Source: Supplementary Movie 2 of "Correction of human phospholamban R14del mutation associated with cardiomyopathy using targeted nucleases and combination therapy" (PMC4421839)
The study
The authors reprogram skin fibroblasts from a patient with inherited dilated cardiomyopathy into induced pluripotent stem cells (iPSCs). The patient is heterozygous for R14del, a deletion of arginine 14 in phospholamban (PLN), a protein that regulates calcium cycling in heart muscle cells. They differentiate the iPSCs towards cardiomyocytes to study the mutation and test ways to counter it.

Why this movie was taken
It is part of the basic description of the differentiated patient cultures, before the calcium and electrical measurements. It shows uncorrected R14del cells 15 days after the start of differentiation; which of the three iPSC clones (L1, L2, L3) is not stated. Single greyscale panel, apparently phase contrast, with no fluorescent marker described. No control culture is shown. The frame interval and duration in real time are not given, and many frames in the file are repeats. The scale bar reads only '100 pixel', with no physical size.

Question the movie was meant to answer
How do the differentiated patient cells look and behave in culture at this stage, and is the behaviour the same across the field?

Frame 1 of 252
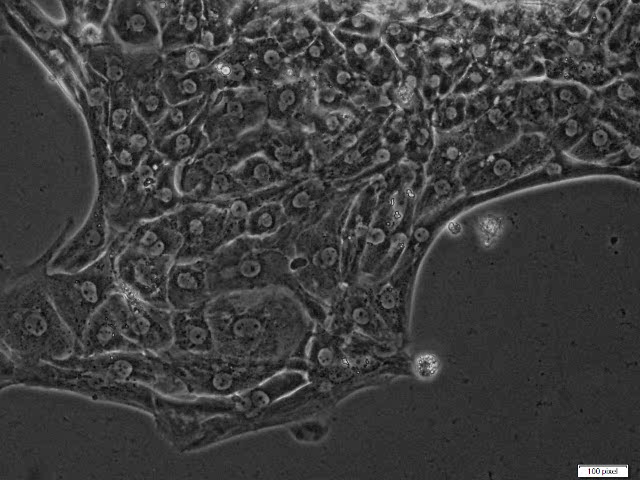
The patient's iPSC-derived cells have formed a cohesive sheet in which any cardiomyocytes would work as small coupled muscles. In such cells an action potential opens L-type calcium channels, the entering calcium triggers further release from the sarcoplasmic reticulum, and the sarcomeres shorten. SERCA2a then pumps calcium back so the cell relaxes, with phospholamban as its brake; phosphorylation normally lifts that brake. What R14del does to the brake is disputed: some work finds SERCA2a over-inhibited (PMC9266971), while one study of patient iPSC-cardiomyocytes argues that the mutant inhibits too little (PMC8709382). The movie asks a simpler question first: which of these cells contract, and do they do so together?

At day 15 the culture is visibly mixed. Small, tightly packed cells with bright borders fill the thicker interior, broad thin cells with large round nuclei and clear nucleoli spread toward the margin, and a cluster of slender, roughly parallel cells lies near the cell-free bay. The smooth, inward-curving edges suggest the sheet is under tension between its anchor points. A few rounded, granular bodies at the margin are probably dying cells or debris, but most cells look well attached.

Shape alone cannot separate cardiomyocytes from fibroblast-like or other cells without a marker, and a single frame cannot show beating. Nor, without a control, can anything here be assigned to the mutation.

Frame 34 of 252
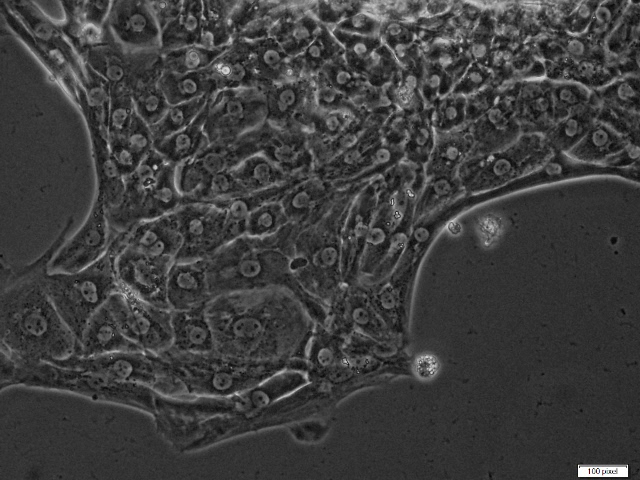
The sheet sits in a mechanically quiet state: no cell visibly shortens between these two frames. Nuclei, cell borders and the slender cells by the cell-free bay keep their positions, and the taut margin neither pulls in nor relaxes. If cardiomyocytes are present, they are probably between beats, with cytosolic calcium low and sarcomeres relaxed. Their membranes would be at rest or slowly depolarising toward the next action potential.

Stillness here does not show that the cells cannot contract. A beat can be brief enough to fall between the moments compared, and repeated frames with no known interval mean the length of this pause cannot be measured. A quiet stretch also cannot be read as an effect of R14del, because immature iPSC-derived cardiomyocytes pause between spontaneous beats anyway, and non-muscle cells would look just as still.

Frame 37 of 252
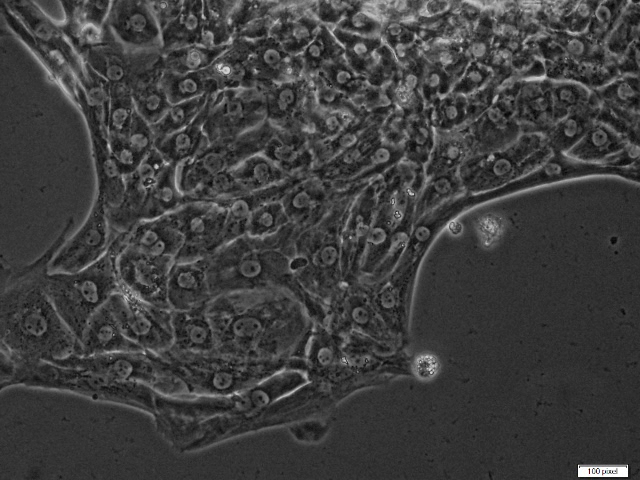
The whole sheet has begun a beat. Packed interior cells, slender cells, spread cells and the bay-edge cells all shift between these two frames, by roughly a tenth of a nuclear diameter and more in the most mobile cells, while specks on the bare dish stay still. The directions differ from place to place: the granular cell moves into the thicker interior, the slender cells move toward the bay, and the bay-edge cell and the upper bay rim move toward each other. A drifting stage would carry everything one way, so this is contraction.

An action potential has probably spread through coupled cardiomyocytes, raising cytosolic calcium nearly together across the field. Widely separated regions start within the same step, as electrically coupled muscle should. The broad, thin interior cell buckles, with its nucleus squared off and a fold near its edge; it may contract itself or be deformed by its neighbours. Some of the moving cells may be passive too. The lower bay margin hardly moves, so its adhesions seem to hold against the pull. Without real timing or a control, neither speed nor any effect of R14del can be judged.

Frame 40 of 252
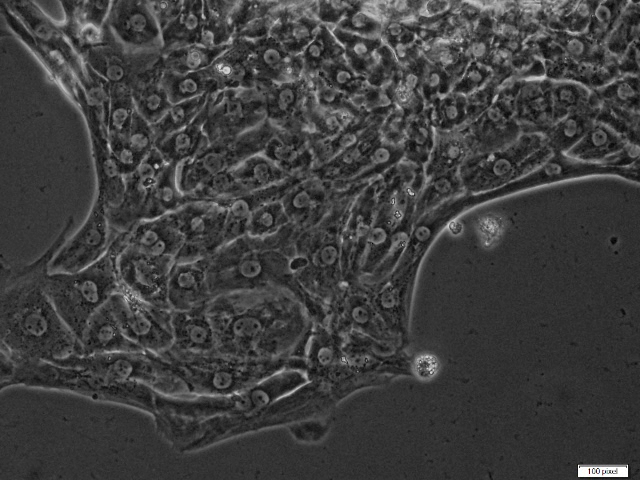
The sheet shortens further and, taken as a whole, reaches or nears the height of its beat. The granular cell is carried deeper into the thicker interior, the slender cells and the bay-edge cell shift further toward the bay, and the nuclei flanking the patch above the slender cells move together with them held at nearly constant spacing. Movement is about a third larger than in the last frame over most regions, so calcium is probably still high and cross-bridges are still pulling.

The cells do not all do the same work. The bay-rim strip between the bay-edge cell and the upper rim is now about 2% shorter, so it probably contains contracting cells. The distance from the granular cell to the nucleus on the far side of the patch has grown by nearly 2%, so the patch is probably being stretched by stronger neighbours. Its lower rim brightens into a rounder outline, which fits a change in cell thickness or curvature during the pull.

The broad cell keeps its fold and squared nucleus, as expected if the tissue around it is still shortened. The lower bay margin remains nearly fixed.

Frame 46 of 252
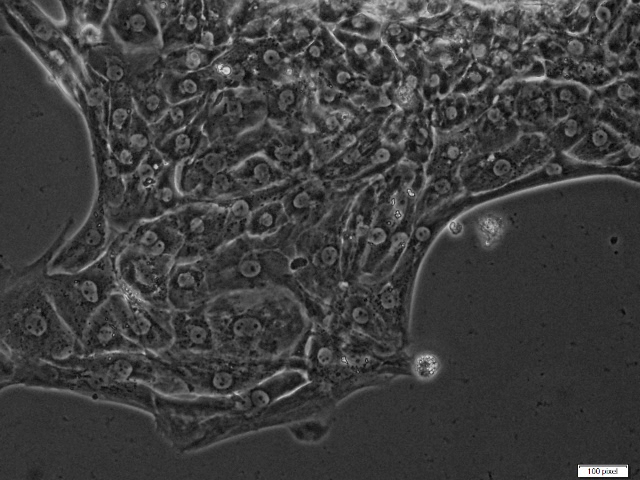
The sheet begins to relax, and different parts do so at different times. In the first half of the interval the bay-edge and slender cells are still moving slightly farther out, while the granular cell in the interior is already more than halfway home. By the end the granular cell is back at its resting place, yet the bay side and the spread cells toward the lower margin still hold most of their displacement.

SERCA2a and membrane exchangers are probably lowering cytosolic calcium everywhere, letting sarcomeres detach and stretched neighbours pull back. The staggered return need not mean that calcium falls later at the bay. In a connected sheet, cells that relax first are drawn out by cells still holding tension, and different loads and adhesions change how quickly each recoils. In other iPSC-cardiomyocyte sheets relaxation also spreads from one region rather than occurring everywhere at once (PMC7511828).

The patch above the slender cells keeps its rounder, brighter outline and the bay-rim strip stays shortened, both consistent with tension that has not yet been released. Without real timing, this relaxation cannot be called slow or blamed on R14del.

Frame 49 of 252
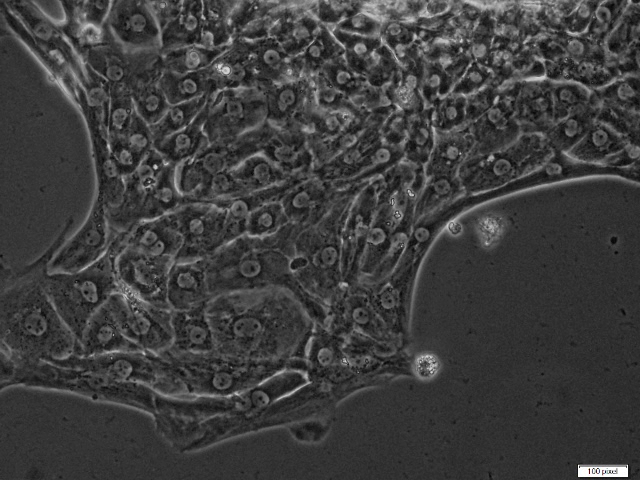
The sheet completes most of its relaxation in this step. The slender cells and the bay-edge cell, which had kept most of their displacement, fall back to about a fifth or a quarter of it, and the bay-rim strip regains nearly all its length. The patch above the slender cells loses most of its rounded outline and the broad cell's nucleus becomes rounder again, so those deformations belong to the beat and reverse with it.

In contracting cardiomyocytes this stage follows the removal of calcium by SERCA2a and the sodium-calcium exchanger: troponin lets go of calcium, cross-bridges detach, and elastic elements in cells, junctions and adhesions restore the resting shape. A full cycle of shortening and recovery has now been seen, in which separated regions start nearly together, so at least some of these cells are working, electrically coupled cardiomyocytes.

The residual displacement is clearest along the bay side. It may be weak remaining tension or simply soft tissue creeping back. Passive non-muscle cells would be carried along in the same way, so movement alone does not say which cells are muscle.

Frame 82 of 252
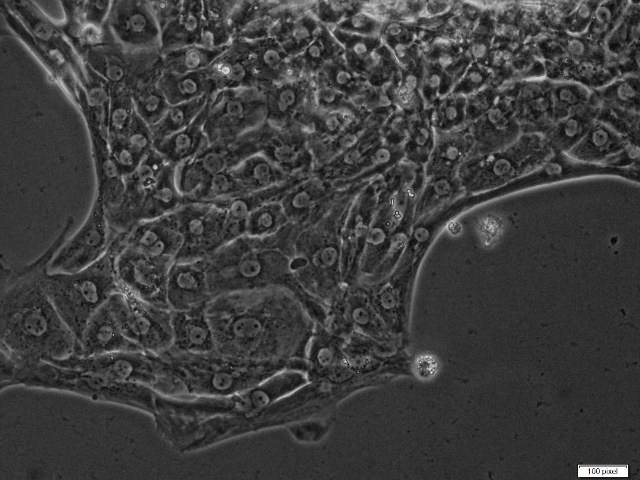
The sheet settles fully and then rests. The slender cells and the bay-edge cell creep back over their last small displacement in the first part of this stretch, after which nuclei, cell borders and margins hold position. The patch above the slender cells and the broad cell's rounded nucleus return to their pre-beat appearance, so the contraction left no lasting deformation.

The quick fall followed by a slow tail is what viscoelastic tissue does when muscle lets go: most of the recoil is elastic, and the remainder is delayed by cytoplasm, junctions and adhesions. A trace of remaining calcium could also contribute. Cardiomyocytes are now in the diastole-like phase, with cytosolic calcium low and sarcomeres relaxed, while spontaneous depolarisation prepares the next action potential.

The pause is much longer than the beat. Its real length is unknown, so it gives neither a beating rate nor a sign of impaired calcium cycling.

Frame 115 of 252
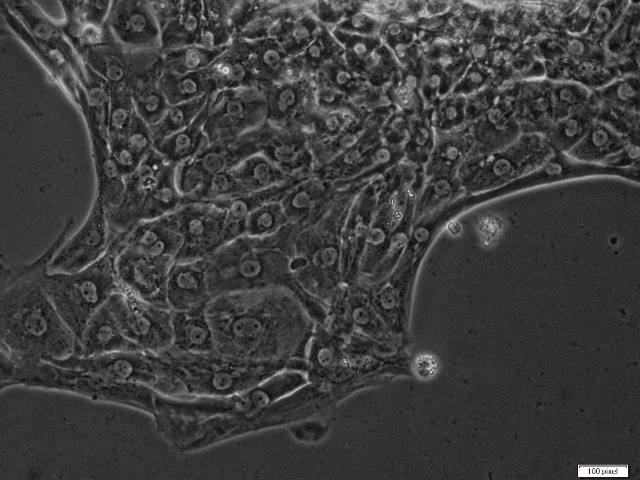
The sheet remains in its resting phase, and no cell shortens at any point in this stretch. Nuclei in the packed interior, those flanking the patch, the slender cells and the taut margin all keep their positions. Cardiomyocytes that shortened in the earlier beat are now electrically and mechanically quiet, with little calcium on their myofilaments and the sarcoplasmic reticulum refilled.

The pause is probably a normal feature of spontaneous activity: the cells depolarise slowly until one region reaches threshold and drives the rest through gap junctions. The site of that pacemaking region cannot be seen here.

The unchanging curve of the margin suggests that steady tension, probably from actomyosin and adhesions, is balanced across the sheet. That resting tension needs no calcium-triggered beat and is common in non-muscle cells too. Unknown timing still rules out any reading about R14del.

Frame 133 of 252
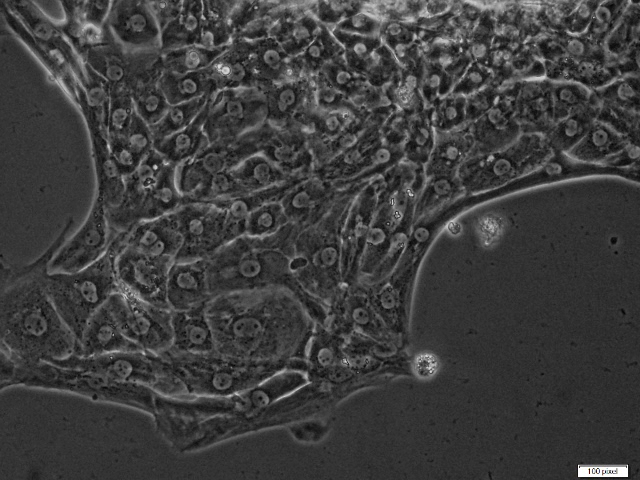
The sheet stays at rest through this whole interval. The broad cell, the patch above the slender cells, the slender cells themselves, the bay-edge cell and the taut margins all keep their resting positions, and any change in the broad cell's nuclear outline is no larger than the flicker over bare dish.

This is still the diastole-like pause after the first beat. Cardiomyocytes probably hold low cytosolic calcium while a pacemaking region drifts toward threshold, perhaps helped by the funny current and by spontaneous calcium release, but nothing in the movie reports membrane voltage. The sheet therefore gives no mechanical warning of its next action potential.

The complete return to rest also shows that the earlier displacement was elastic rather than migration or remodelling. A resting interval cannot be judged long or short without real timing, nor compared with healthy cells without a control.

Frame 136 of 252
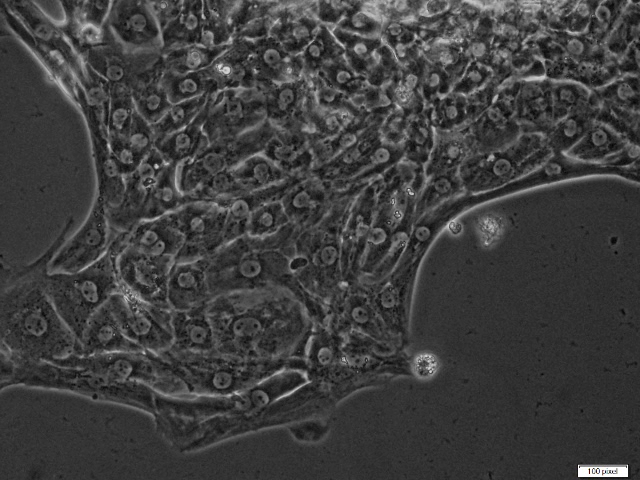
The sheet contracts for a second time, and again the whole field takes part. Between these two frames the granular cell moves into the thicker interior, the slender cells and bay-edge cell move toward the bay, and the bay-rim strip shortens by about 2%. The pattern of directions closely matches the first beat, while specks on the bare dish stay still.

The same cells being pulled the same way is what repeated excitation of one coupled sheet should produce: action potentials raise calcium, sarcomeres with fixed orientations shorten, and junctions and adhesions set the direction of each local pull. The rise is already close to complete after a single step, so contraction is fast compared with the preceding rest.

The broad cell folds and its nucleus squares off as before, and the patch above the slender cells lengthens and gains its rounded bright lower rim, so both follow the beat. The patch is probably being stretched rather than driving the movement. The lower bay margin stays anchored. Cells that move are not all shown to be muscle, because softer neighbours would be carried along.

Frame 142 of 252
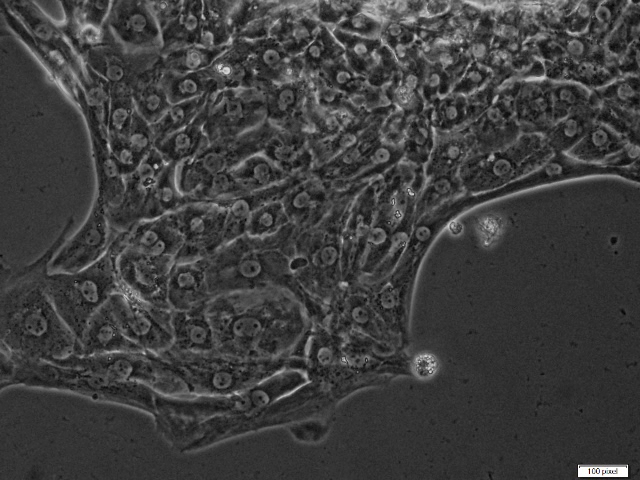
The second beat reaches its peak and begins to relax. In the first half of this interval the whole sheet shortens slightly further. By the end the granular cell in the thick interior has returned almost to rest, while the bay-edge and slender cells still hold their full displacement and the bay-rim strip remains shortened.

The first beat released in the same order, so the stagger is a property of the tissue rather than chance. Cardiomyocytes in the interior may relax earlier, or all may relax together while differences in stiffness, load and adhesion make the interior recoil first. Cells still under tension at the bay can also pull relaxed neighbours out. Calcium imaging would be needed to tell these apart.

The patch above the slender cells keeps its rounded outline because the bay side has not yet let go, and the broad cell is only starting to lose its fold. SERCA2a is presumably returning calcium to the sarcoplasmic reticulum, but the movie shows only the mechanical result. Without real timing, the longer hold at the bay cannot be called prolonged or linked to R14del.

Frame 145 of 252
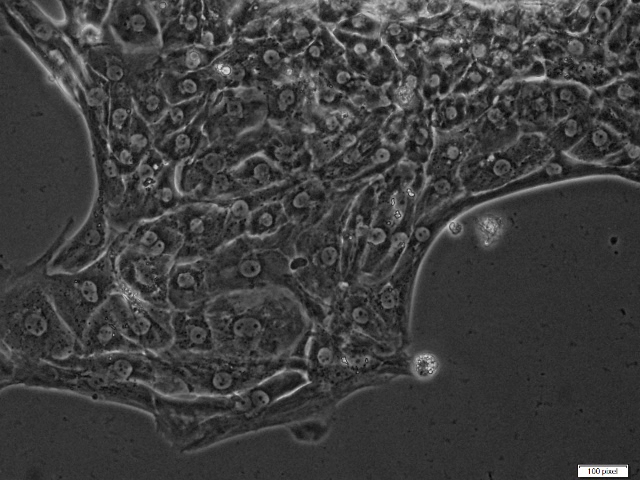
The sheet relaxes broadly in this step. The slender cells and the bay-edge cell move back toward the interior by about two fifths of their displacement, and the bay-rim strip regains nearly half of the length it lost. The granular cell is already at rest and stays there, so recoil has passed from the thick interior to the bay side.

This is what falling calcium should look like at the mechanical level: cross-bridges detach and stretched junctions, cytoplasm and adhesions draw cells back. The patch above the slender cells becomes less rounded and the broad cell's fold fades with it, again linking their shapes to the state of the surrounding sheet. Spread cells toward the lower margin also move back but keep more of their displacement than the interior does.

Fine texture changes too, but the coordinated return of separate landmarks toward their own resting places cannot come from picture quality. How fast calcium itself is removed in these R14del cells remains unseen.

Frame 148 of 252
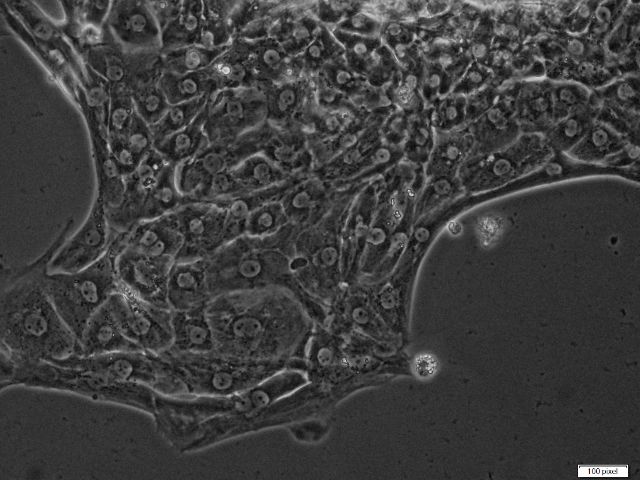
The sheet continues to relax toward rest. The slender cells, the bay-edge cell and its rounded neighbour lose about half of their remaining displacement, and the bay-rim strip lengthens again. The patch above the slender cells loses more of its rounded outline instead of gathering, and the broad cell's fold has largely gone.

Both deformations therefore rise and fall with the sheet, as they did in the first beat. Most cross-bridges have probably detached, leaving elastic recoil to bring the cells home. The steps become smaller as rest approaches, which fits a driving force that fades as stretched junctions and adhesions shorten.

The interior reached rest first, so what remains is mainly movement of the bay side and the spread cells. No fresh shortening starts here: every displaced landmark moves toward its resting place, and none is pulled away from it. Relaxation this ordered argues against a second, weaker twitch arising on top of the beat.

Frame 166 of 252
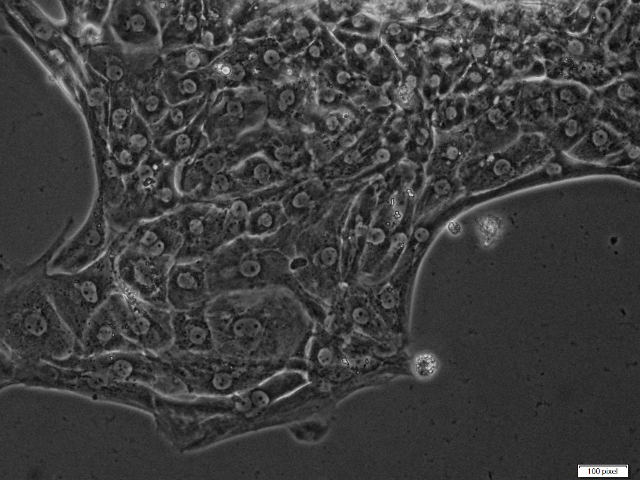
The sheet completes the second relaxation and comes to rest. The last small displacement of the slender cells and the bay-edge cell disappears gradually, the patch above the slender cells regains its smoother resting look, and the broad cell's nucleus returns to its rounder outline. The interior nuclei and the taut margins then hold position.

The slow tail resembles the one after the first beat and probably reflects viscous creep of cytoplasm, junctions and adhesions after most cross-bridges have let go. Two full cycles now end at almost the same resting shape, so the cells are neither drawn progressively together nor stretched out by beating.

Any cardiomyocytes are back in a diastole-like state, with SERCA2a and membrane exchangers keeping cytosolic calcium low. No additional twitch interrupts the recovery, although a calcium event too weak to move the cells would be invisible here.

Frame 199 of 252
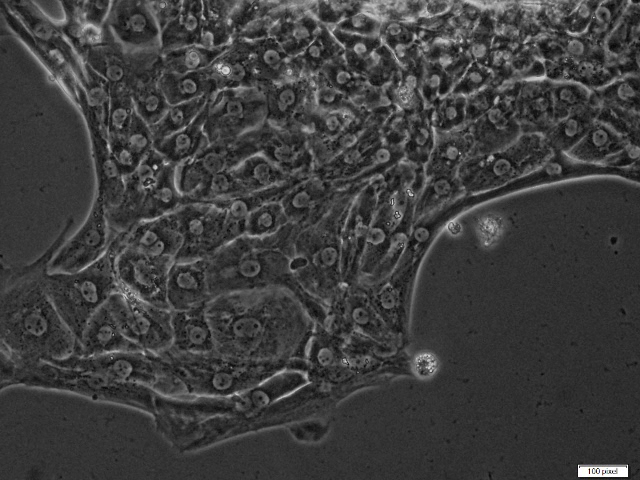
The sheet stays in its second resting phase, and no cell shortens at any moment of this stretch. The slender cells, the small nuclei below them, the patch and its flanking nuclei, and the broad interior cell all keep their resting shape and position. The margin keeps its taut curve, held by steady actomyosin tension and adhesions rather than by beating.

Cardiomyocytes that drove the two beats are probably relaxed, with little calcium on their myofilaments, while a pacemaking region recovers and depolarises again. The pause resembles the earlier one in being completely quiet, with no partial or local twitches between beats. That argues against obvious aftercontractions here, though a calcium release too small to shorten cells would not show.

Aftercontractions have been described with R14del in other systems (PMC9266971), but this short, untimed and unstimulated record has no control and cannot test for them.

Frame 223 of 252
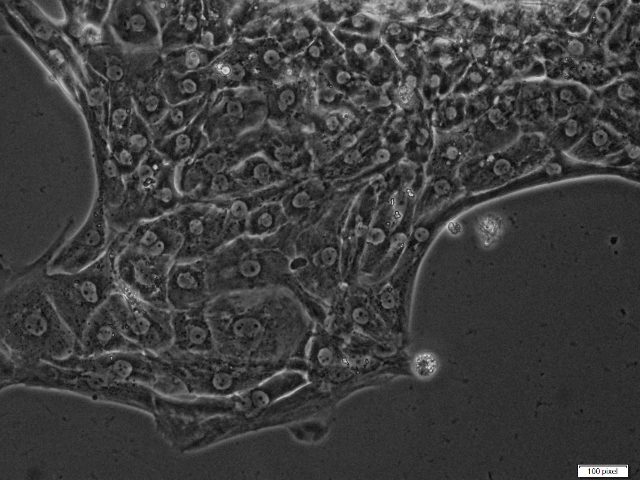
The sheet remains at mechanical rest right up to the end of this interval. The slender cells, the nucleated cells between them, the patch and the bay margin hold their shape and spacing. Cardiomyocytes are probably still in diastole, with too little cytosolic calcium to drive their sarcomeres.

The rounded granular cell at the corner of the bay is an exception of a different kind. It has crept slightly over the movie, through both beats and both pauses, rather than moving out and back. It is loosely attached and probably rocking or changing shape, which is not contraction. Its steady change is useful, because it shows that the two beats were recorded at different times and are not one clip shown twice.

Spontaneous, repeated excitation of a coupled sheet is therefore the best explanation of the two cycles. A rate cannot be given without real timing, and no R14del effect follows from the pause.

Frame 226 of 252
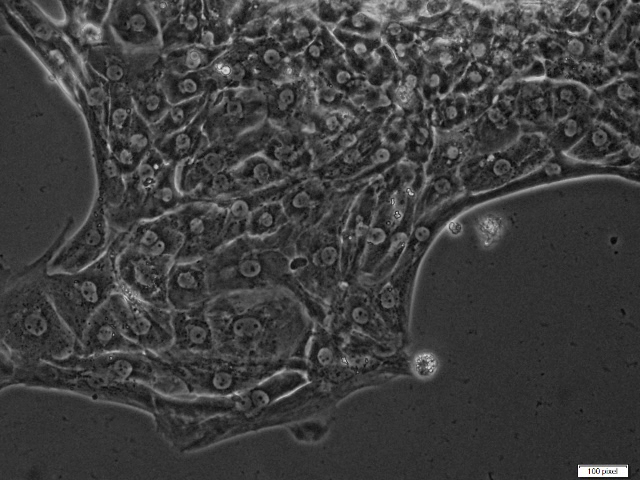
The sheet starts its third contraction, caught about halfway up. The granular cell moves into the thick interior, the slender cells move toward the bay, and the bay-edge cell and the upper bay rim approach each other. These are the same directions as in the two earlier beats. Each region has covered roughly half of the distance that it covered before, so cells across the whole field are shortening at nearly the same time.

That even progress is what fast electrical spread through gap junctions should give. A wave passed on purely by mechanical pulling would more likely leave distant cells behind, although one frame is too coarse to show the route of excitation or where it began.

The patch above the slender cells is lengthening as its neighbours pull, and its rounded lower rim begins to appear. The broad cell's fold returns as well, only partly developed. Both are probably consequences of the beat rather than its source. The lower bay margin stays anchored, and the resting pause before this beat was about as long as the last one in frames.

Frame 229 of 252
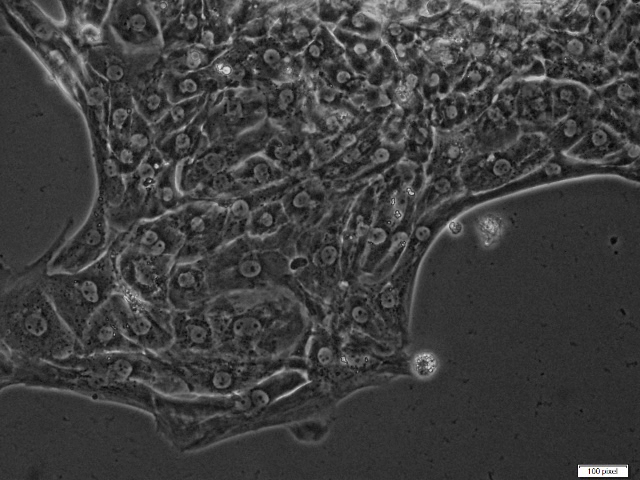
The sheet completes its third contraction. Cells across the field continue the movement begun in the last frame, nearly doubling their displacement: the granular cell goes deeper into the interior, the slender and bay-edge cells go farther toward the bay, and the bay-rim strip reaches a shortening of 2-3%. Calcium is probably near its peak effect on the myofilaments, with cross-bridges pulling against adhesions that hold the lower margins almost still.

The size and directions of the pull are nearly the same as in the first two beats, so the sheet contracts reproducibly, without visible weakening or change of pattern over this short record. Such constancy suggests that the same cells are recruited each time.

The broad cell's nucleus is pulled into a squared, H-like outline beside a bright fold. The surrounding tissue moves at the same moment and the same shape appeared at the earlier peaks, so this is a real deformation of a thin cell. Whether it contracts or is crumpled by its neighbours cannot be told from shape.

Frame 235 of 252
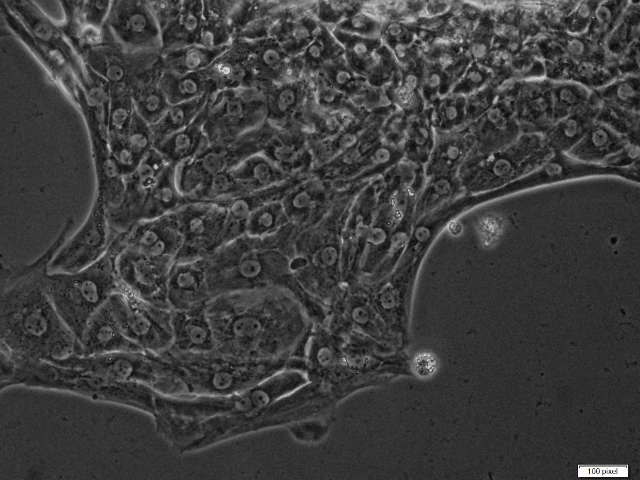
The sheet holds its contraction briefly and then relaxes by about half. At first most cells stay displaced and the bay-edge cell even moves slightly farther, while the granular cell in the thick interior has begun to return. By the end the granular cell is at rest, whereas the bay-edge and slender cells still keep a little over half of their displacement.

The interior has now recoiled before the bay side in all three beats. Its cardiomyocytes may lower calcium or shorten for less time, or the whole sheet may relax together and the softer or less loaded parts recoil first. Either way, excitation seems nearly simultaneous while mechanical release is not.

The patch above the slender cells opens and its rounded rim fades, and the broad cell's fold largely disappears, as junctions and adhesions draw neighbours back. SERCA2a is presumably clearing calcium at this stage. Diastolic calcium removal in R14del cells cannot be judged from this, because there is no calcium signal, real timing or control.

